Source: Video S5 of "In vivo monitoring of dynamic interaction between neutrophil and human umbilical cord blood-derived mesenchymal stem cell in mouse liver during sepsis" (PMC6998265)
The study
The authors inject human umbilical cord blood-derived mesenchymal stem cells (hUCB-MSCs) into mice, induce a sepsis-like state with lipopolysaccharide (LPS), and film the liver of live, anaesthetised animals to study how host cells and the injected cells behave.

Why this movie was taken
It belongs to the set on neutrophils and hUCB-MSCs in the inflamed liver of LysM-GFP+/- mice. hUCB-MSCs were injected into the tail vein 24 h before LPS (0.5 mg/kg, intraperitoneal), and imaging was done about 6 h after LPS. Green is GFP, described as neutrophils; red is the CellTracker CMTPX dye used to label the hUCB-MSCs before injection. The paper does not identify the large orange cells. Single-panel two-photon view; the methods give stacks at 1 µm steps, 40 µm depth, every 60 s. The printed clock runs from 00:00:00 to 00:32:00 (h:min:s, 33 frames). Printed scale bar 20 µm.

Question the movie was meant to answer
How do the green cells move, if at all, in relation to the red-labelled cells over the recording?

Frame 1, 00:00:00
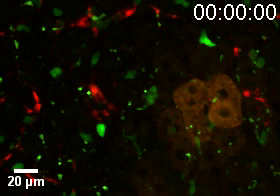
This is the liver of a living mouse about six hours into LPS-driven inflammation. Normally, plates of hepatocytes are separated by sinusoids, narrow capillaries where Kupffer cells clear particles from slow-flowing blood. LPS activates these resident cells and the endothelium, and in other work on endotoxaemia neutrophils then stick directly in the slow sinusoids without rolling, spread and crawl [PMC4330908]. The movie asks whether host GFP cells approach, touch or leave the CMTPX-labelled material.

Many GFP-positive cells already occupy the tissue, most roughly 10 µm across and rounded or slightly elongated, as expected of neutrophils. In LysM-GFP mice the bright cells are almost all neutrophils, whereas dim ones include monocytes and macrophages [PMC7527534], although depth also dims a cell here. The much smaller specks emit in both channels, unlike the GFP cells, so they are probably autofluorescent granules. CMTPX lies in slender, branched bodies that probably follow sinusoids. They could be squeezed MSCs, MSC remnants, or Kupffer cells that engulfed dye. After tail-vein injection in another study, MSC label reached the liver within 24 h but no viable MSCs were recovered there [PMC3458305], so dye alone does not prove a living MSC. Some GFP cells lie beside the label, but one frame cannot separate attraction from chance crowding.

The large cells with dark round nuclei, one apparently binucleate, look like hepatocytes; why only a few are bright is unclear, perhaps autofluorescence or acquired dye. The dark surroundings are probably mostly unlabelled parenchyma. Motility cannot yet be judged.

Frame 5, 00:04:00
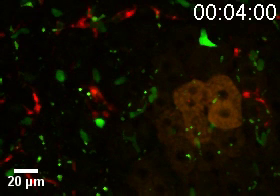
Several GFP cells are crawling at about 1 to 4 µm/min, a pace that suits adherent neutrophils migrating on the sinusoid wall and is far too slow for cells carried by blood. The hepatocytes and CMTPX bodies hold their places, so this is not tissue drift. The brightest motile cell advances about 7 µm to the lower edge of the central CMTPX-labelled cluster. Its trailing end stays tapered, then pulls in as the cell rounds up, consistent with actin pushing the front and myosin retracting the rear.

Two dimmer cells, above and to the right, move roughly 10-14 µm toward the same cluster, and a third on its far left side comes about 5 µm nearer. Farther right, a cell stretches out of a GFP-positive group along a curved path, perhaps a sinusoid. Traffic is not all inward: a bright cell well below and to the left crawls about 8 µm away, past other CMTPX material. Others barely move, including the large angular one, possibly a macrophage.

This convergence could reflect chemoattractants from the labelled material or from nearby Kupffer cells or endothelium, but shared vessel paths could also produce it. Apparent contact does not yet show adhesion or uptake.

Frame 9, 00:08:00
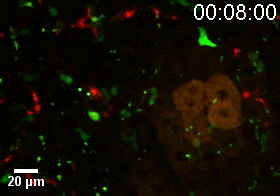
GFP cells keep crawling toward the central CMTPX cluster, and some now move along its edges instead of stopping at first contact. The brightest motile cell travels about 7 µm up the lower left edge, stretching and then becoming more compact. It now covers one small CMTPX spot, which could mean overlap in depth, close contact or uptake; the main labelled body keeps its shape. A dimmer cell covers about 17 µm, slipping down the opposite flank. Its long, narrow shape suggests it is squeezing through the same sinusoid, past or around the labelled body.

Three more cells close in by about 5-10 µm. The one on the curved path pulls in its long tail and rounds up, consistent with rear contraction. Approach from several sides makes a local attractant more plausible, perhaps relayed between neutrophils as in swarming elsewhere, but no tight cluster has formed. Higher up, another GFP cell slides about 9 µm along the downward process of a separate branched CMTPX body and still touches its tip, so cells crawl along labelled material there too. The angular cell stays put.

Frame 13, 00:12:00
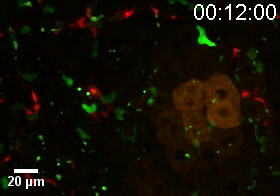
The GFP cells are now working around the central CMTPX cluster, changing shape more than covering ground. The brightest motile cell moves about 7 µm up and away from the lower edge, flattening from a compact oval into a two-lobed crescent as a new front pushes out sideways. CMTPX material reappears in the same place once its rear has gone, so the overlap seen at 8 min was probably passing contact or depth overlap; lasting uptake of that spot now looks unlikely.

On the opposite flank, two dimmer cells close up into one elongated mass, probably touching or overlapping. A third edges about 4 µm nearer, as does the cell on the far side, which points its broad front toward the cluster and trails a narrow tail. This favours a local cue, though crowding remains loose.

The cell on the separate branched CMTPX body above lets go of it, travels about 11 µm toward the cluster and thins into a rod, probably moulded by a narrow sinusoid. Contact with label is therefore not always lasting, and vessel geometry still helps explain the routes. Below and to the right, a dim, thin, branched GFP cell lengthens one arm toward the cluster and shortens another, as if testing a vessel fork. The angular cell remains anchored.

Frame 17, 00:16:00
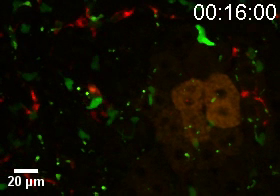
The brightest motile GFP cell crawls into the gap between the upper and lower parts of the central CMTPX cluster, advancing about 7 µm. Its leading lobe extends first, then the rear lobe draws in until the crescent becomes an oval with a short tail, fitting actin-driven protrusion followed by myosin-driven retraction. It now abuts the upper labelled body, whose shape hardly changes, so nothing shows uptake or damage.

On the opposite flank, the two-cell mass pulls apart at 13 min. One end reaches under the upper body toward the brightest cell and fades, perhaps by changing depth; the other slides down and, by 15 min, meets the third cell beside the lower labelled fragments. Neighbours are thus exchanged within minutes, which argues for mobile, loosely attached cells. The cell on the far side creeps only 2-3 µm, drawing its tail into a thread.

The thin branched cell below and to the right gathers a rounded body at the tip of its advancing arm from 14 min while its other arms thin, much as a squeezed leukocyte commits to one branch. The rod-shaped cell continues about 11 µm toward the cluster, shortening and widening, perhaps where its sinusoid is less tight. Both approaches fit a local cue, but vessel routes could also explain them.

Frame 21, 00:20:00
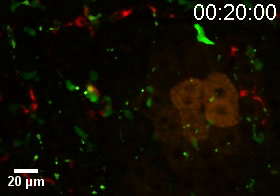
The brightest motile GFP cell is now pushing onto the upper CMTPX body rather than just abutting it. It pulls in its tail within the first minute, then advances about 7-8 µm, and from 18 min its front shares space with the label. GFP over the body rises as GFP in the gap falls, with little change in the total, so one cell is spreading over the labelled surface or passing above or below it, not a second arriving. The CMTPX outline persists. Nibbling or uptake is possible but unproven, especially since the earlier overlap reversed.

On the flank, the joined cells pull in a lower arm and send a new front up toward the upper body by 20 min. The former rod-shaped cell covers another 11 µm, rounding just short of that body along almost exactly the track an earlier dim cell took in the first minutes. Such reuse suggests a shared sinusoid is guiding them. The far-side cell bends and extends its front about 3 µm, and the formerly branched cell closes about 7 µm.

Below the cluster, a dim cell comes into view and slides toward another GFP cell. Recruitment keeps a local cue plausible, yet a GFP cell beside the left CMTPX body creeps away, so attraction is not uniform.

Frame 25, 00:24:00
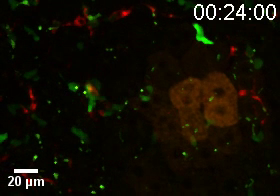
The brightest motile GFP cell reverses direction, much as a crawling neutrophil does when it builds a new actin-driven front on a different side. Its overlap with the upper CMTPX body peaks at 22 min, then over two minutes it sends a narrow process about 10 µm back to the lower CMTPX fragments. Its body thins over the upper labelled body and their overlap shrinks by roughly a third, leaving the label in place. Wholesale uptake of that body now looks unlikely, and probing or crawling over it more likely; nibbling cannot be excluded.

The former rod-shaped cell covers about 8 µm and settles against the upper body's far edge, still on the earlier cell's track. On the flank, the front sent up by the joined cells thins, parts from the rest and settles at the upper body's lower edge, so two cells that had met probably separate again. The remaining flank cell flattens beside the lower fragments, and the formerly branched cell closes about 10 µm to touch it by 24 min. The far-side cell advances only about 3 µm and rounds up. Recruitment therefore continues while individual contacts turn over, resembling local patrolling more than a stable swarm. Another bright GFP cell crawls into view at the left edge, away from the cluster.

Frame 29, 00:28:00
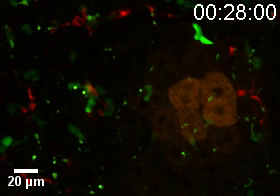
The brightest motile GFP cell largely completes its reversal: by 25 min its stretched rear has drawn back from much of the upper CMTPX body, leaving its bulk in the gap above the lower fragments. The front hardly advances, so this is mainly rear retraction, probably myosin-driven. About a third of the earlier peak overlap stays on the near shoulder of the upper body, so the cell may still straddle it or have left a fragment there. The label remains in place, which favours reversible contact over engulfment; transfer of a little dye cannot be excluded.

The flank cell and the newly arrived neighbour join into one crescent curved around the lower fragments, drawing in the outer end. The former rod-shaped cell slides about 6 µm down the upper body's far side, again along the earlier cell's route. A dim cell above the cluster moves about 10 µm, partly toward it, but the far-side cell only reshapes. GFP cells thus stay near the label while changing partners and posture.

The newcomer at the left edge crawls about 5 µm inward and rounds up, well away from this cluster.

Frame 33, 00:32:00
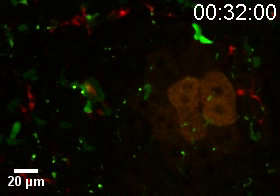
GFP cells continue to gather at the central CMTPX cluster, and those already there spread along its edges. The dim cell above elongates and crawls nearly 20 µm, about 5 µm/min, reaching the far-side cell where that cell's tail thread had lain, so both probably use one vessel. The far-side cell stretches in turn, and from 29 min its GFP runs on into the patch over the upper body's near shoulder. Along the other side, GFP signal lengthens into a curved rim as the crescent below shrinks, suggesting that part of the crescent and the former rod-shaped cell slide together along a shared sinusoid wall. A rim is not engulfment: the label persists inside it. The brightest motile cell moves only about 2 µm, its lower end still overlapping a small fragment.

Below the cluster, what looked like one cell stretches and separates into two GFP bodies; mature neutrophils do not divide, and a dim cell had slid up to this one around 20 min, so they were probably overlapping neighbours. The left-edge newcomer polarises and crawls about 12 µm toward the left CMTPX body, leaving a trailing foot.

Over 32 minutes, motile GFP cells visit and sometimes leave nearly stationary CMTPX material. A local cue is plausible, but uptake, MSC viability and chemoattraction remain unproven.

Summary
In the LPS-inflamed liver, GFP-positive cells, probably mostly neutrophils with some dimmer monocytes or macrophages, crawl through tissue, likely along sinusoid walls, at roughly 1-5 µm/min, while CMTPX-labelled bodies and hepatocytes stay nearly fixed apart from a slow shared drift of about 5 µm. In other work on endotoxaemia, neutrophils adhere in sinusoids by binding endothelial hyaluronan through CD44 and then crawl [PMC4330908]; neither molecule is labelled here.

From 0 to 8 min, several GFP cells converge on the central CMTPX cluster. The brightest motile cell reaches its lower edge by 4 min, enters the gap between the labelled parts by 16 min and spreads over the upper body, with most overlap at 22 min. By 24 min it has sent a process back toward the lower fragments, and by 25 min much of its rear has withdrawn, though GFP stays on the near shoulder. Its shape changes fit actin-driven protrusion and myosin-driven retraction. Flank cells meet, part and meet others. More cells keep arriving, and by 32 min GFP signal curves around the upper body. Some cells elsewhere leave CMTPX material, crawl away or barely move, so the population is mixed.

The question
The movie answers this partly. GFP cells do move relative to CMTPX material: several approach the central cluster (0-8 min), work along its edges (12-20 min), and reverse or change partners (13-28 min), while others gather beside it (32 min). One cell slides along a separate branched CMTPX body and leaves it by 12 min. Attraction is not general, because the labelled bodies beside the bright hepatocytes draw no comparable crowd. That departing cell then follows, minutes later, nearly the same track as an earlier cell, down to the far side of the upper body, which favours a shared vessel route.

The companion movies also urge caution. GFP clusters grow in the LPS-only movie without any MSCs, while branched CMTPX bodies in the MSC-only movie gather no such cluster. LPS can therefore drive clustering without the label. A local cue at the central cluster is plausible, but one cluster and uncertain depth leave chemoattraction, adhesion and uptake unresolved.

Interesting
First, GFP cells border the upper central CMTPX body on both sides by 32 min, when the label looks smaller and duller. Dulling is a poor sign of stripping: it begins before any overlap, and the left CMTPX body, which has no such crowd, loses about as much, just over half. Bleaching or a depth change explains it better. The bordering is fairly clear; removal is unsupported. Volumetric imaging with viability and phagosome markers would test it.

Second, the very bright angular GFP cell stretches from about 15 to 18 µm into a bent rod yet stays anchored while other cells crawl. It may be a macrophage or an arrested neutrophil. The behaviour is clear, identity is a guess. Ly6G, F4/80 and vessel labelling would distinguish them.

Third, the branched CMTPX body at upper left shows a dark centre from about 14 min. This could be a nucleus coming into focus in an intact cell, or a vacuole in an MSC or a dye-laden Kupffer cell. Confidence is low, and in another study no viable MSCs were recovered from liver after tail-vein injection although their label was there [PMC3458305]. Nuclear dye, human-specific antigen and F4/80 staining would test it.

